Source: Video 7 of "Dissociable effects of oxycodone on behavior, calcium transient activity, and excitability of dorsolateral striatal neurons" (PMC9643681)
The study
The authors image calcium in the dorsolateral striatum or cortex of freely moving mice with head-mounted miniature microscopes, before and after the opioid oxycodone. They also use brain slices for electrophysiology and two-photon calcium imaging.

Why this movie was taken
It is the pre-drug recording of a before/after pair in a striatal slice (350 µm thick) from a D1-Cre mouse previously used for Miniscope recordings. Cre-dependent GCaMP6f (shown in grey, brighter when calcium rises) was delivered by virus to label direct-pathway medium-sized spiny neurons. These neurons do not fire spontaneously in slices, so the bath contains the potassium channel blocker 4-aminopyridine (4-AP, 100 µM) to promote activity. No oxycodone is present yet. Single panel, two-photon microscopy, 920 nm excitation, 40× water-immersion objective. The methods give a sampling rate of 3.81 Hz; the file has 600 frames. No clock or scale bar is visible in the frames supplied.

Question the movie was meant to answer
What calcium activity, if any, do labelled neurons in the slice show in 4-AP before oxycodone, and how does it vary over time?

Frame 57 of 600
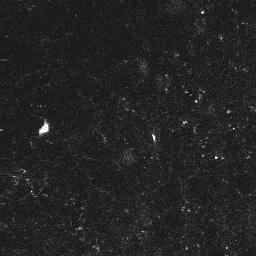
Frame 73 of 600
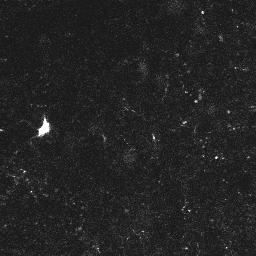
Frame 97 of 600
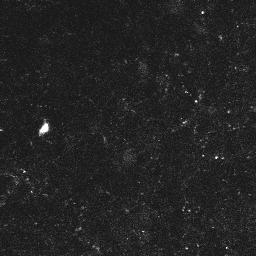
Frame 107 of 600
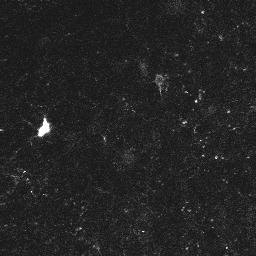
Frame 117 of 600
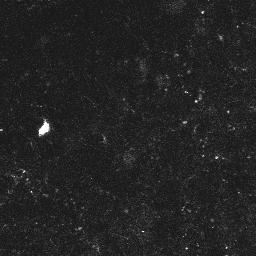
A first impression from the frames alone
A slow arbor ramps and decays five times, unlike either active soma. Seen: the structure rises over several seconds and fades over several more, with onsets near frames 46, 158, 282, 435 and 521 and no soma visible in the plane. The two active somata jump within a few frames. Known: GCaMP6f reports single spikes or short bursts with a fast rise, so a multi-second ramp needs prolonged firing, a long plateau or slow calcium release. The notes cite slow store-dependent transients in other striatal slices (PMC3893197). Inference: this may be a second mode of calcium signalling in the same labelled population under 4-AP. If so, event counts before and after oxycodone would mix two mechanisms.

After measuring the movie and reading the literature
Hidden cells' thin and thick parts brighten differently
In one mouse striatal slice, a short branch with no visible cell body brightened slowly five times while scattered beads up to about 155 pixels away brightened earlier and faded sooner, as if they share a long-lasting drive that the thicker branch adds up; a second branch and bead behave similarly, less cleanly.

Untested first: no action potential blocker, store blocker, depth scan or electrode was used, so the cause cannot be settled from this movie.

The first reader's observation holds. A short process with no soma in the plane brightens in five of five stated events, rising over 10-12 frames and decaying over about 10. Soma 2 rises in 1-2 frames. The left soma is saturated; its unsaturated pixels usually rise in 2-5 frames, but it climbs for about 15 frames once, and for about 10 in Video 8. The contrast is therefore not absolute, and the two-mechanism reading is not supported.

The process has distant partners. Nine groups of pixels, up to about 155 pixels away, share its events; shifted templates found 0-5 groups. Beads respond in 48 of 50 bead-events, and in 46 of those they are stronger early than late, whereas the process is stronger late in five of five. Noise or clipping does not produce this. Leaky integration of the bead signal predicts each held-out process event better than a delay does, in five of five for both bead sets.

I then looked for slow spots without using the process as a template. A second process and bead share about ten events, timed independently of the first set. The bead reaches half height first in ten of ten.

Several measurements go against a simple version. In the second set the process falls later in only seven of ten, and its size relative to the bead varies about fivefold. In Video 8 the one event shows no bead lead, and most distant groups stay at noise. Onset is graded, farthest bead first, which a slow wave could also give, although the beads fall together.

The most likely account is a hidden labelled neuron driven for 16-23 frames, with thin parts tracking the drive and the thicker part summing it. Seen: timing and shapes. Inferred: one cell, spiking drive, and that beads are axonal or thin dendrite. Slow store release, known in striatal somata (PMC3893197), remains possible. That different compartments clear calcium at different speeds is known (PMC6664352). What is left is this pairing in one 4-AP field.

The paper's Figure 7 plots only the two somata, so its traces do not mix these structures in. After oxycodone the process shows one event and the second set none; one field cannot show a drug effect. Absolute time is uncertain: 0.994 s per frame from Figure 7, or 0.26 s at 3.81 Hz.

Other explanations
1. Slow store-dependent (mGluR5-IP3) release, the first reader's lead. For: multi-second events, irregular gaps (112, 124, 153, 86 frames), graded onset, no visible steps. Against: beads rise in a few frames and fall together, and the ramp is predicted by integration. No blocker. 0.20.
2. Several cells driven together. For: bead-process continuity is not traced; 4-AP synchronises cells, and both somata fire together near frame 428 in Video 8. Against: neither soma (shift test 0.21) nor the second set (0.73) follows the process in Video 7. 0.13.
3. Glial cell with leaky expression. For: no soma seen. Against: line of beads and scattered puncta, no bushy territory. 0.06.
4. Drift, focus, clipping or selection artefact. Against: drift 0.8 px, simulated clipping and noise fail, template nulls. One shifted template did give 5 groups. 0.03.
5. A small remainder, about 0.03, is left for other causes.

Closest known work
PMC3893197 (opened) is nearest: spontaneous slow calcium events in striatal slice neurons (median 18 s) and astrocytes, TTX-resistant, mGluR5/IP3-dependent. Same: slow spontaneous striatal events, similar length if Figure 7's bar is right. Differs: Fura-2, no 4-AP, round somata only, 2 s sampling. 
PMC6927941 (opened): store-operated channels in those events, in TTX; same differences.
PMC6664352 (opened): review; calcium decay depends on compartment and volume. The principle is known.
PMC9643681 (opened): source, somata only.
Left as new: the early-bead, late-process pairing during long 4-AP events in D1-Cre striatal tissue, in one field. My searches were limited (9 queries).

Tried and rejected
Link of the process to the left soma: 1 of 5 onsets within one frame; shift test 0.21. To soma 2: none. To the second set: 0.73. Beads leading in Video 8: not found. My first-draft wording 'near-simultaneous onset with no order by distance' was wrong: the pooled onset is graded, farthest bead first. Steps in the ramp: not resolvable. Other slow spots: (54,231) has one event overlapping the second process event but lasting differently; (16,176) drifts slowly over the movie; neither was pursued.

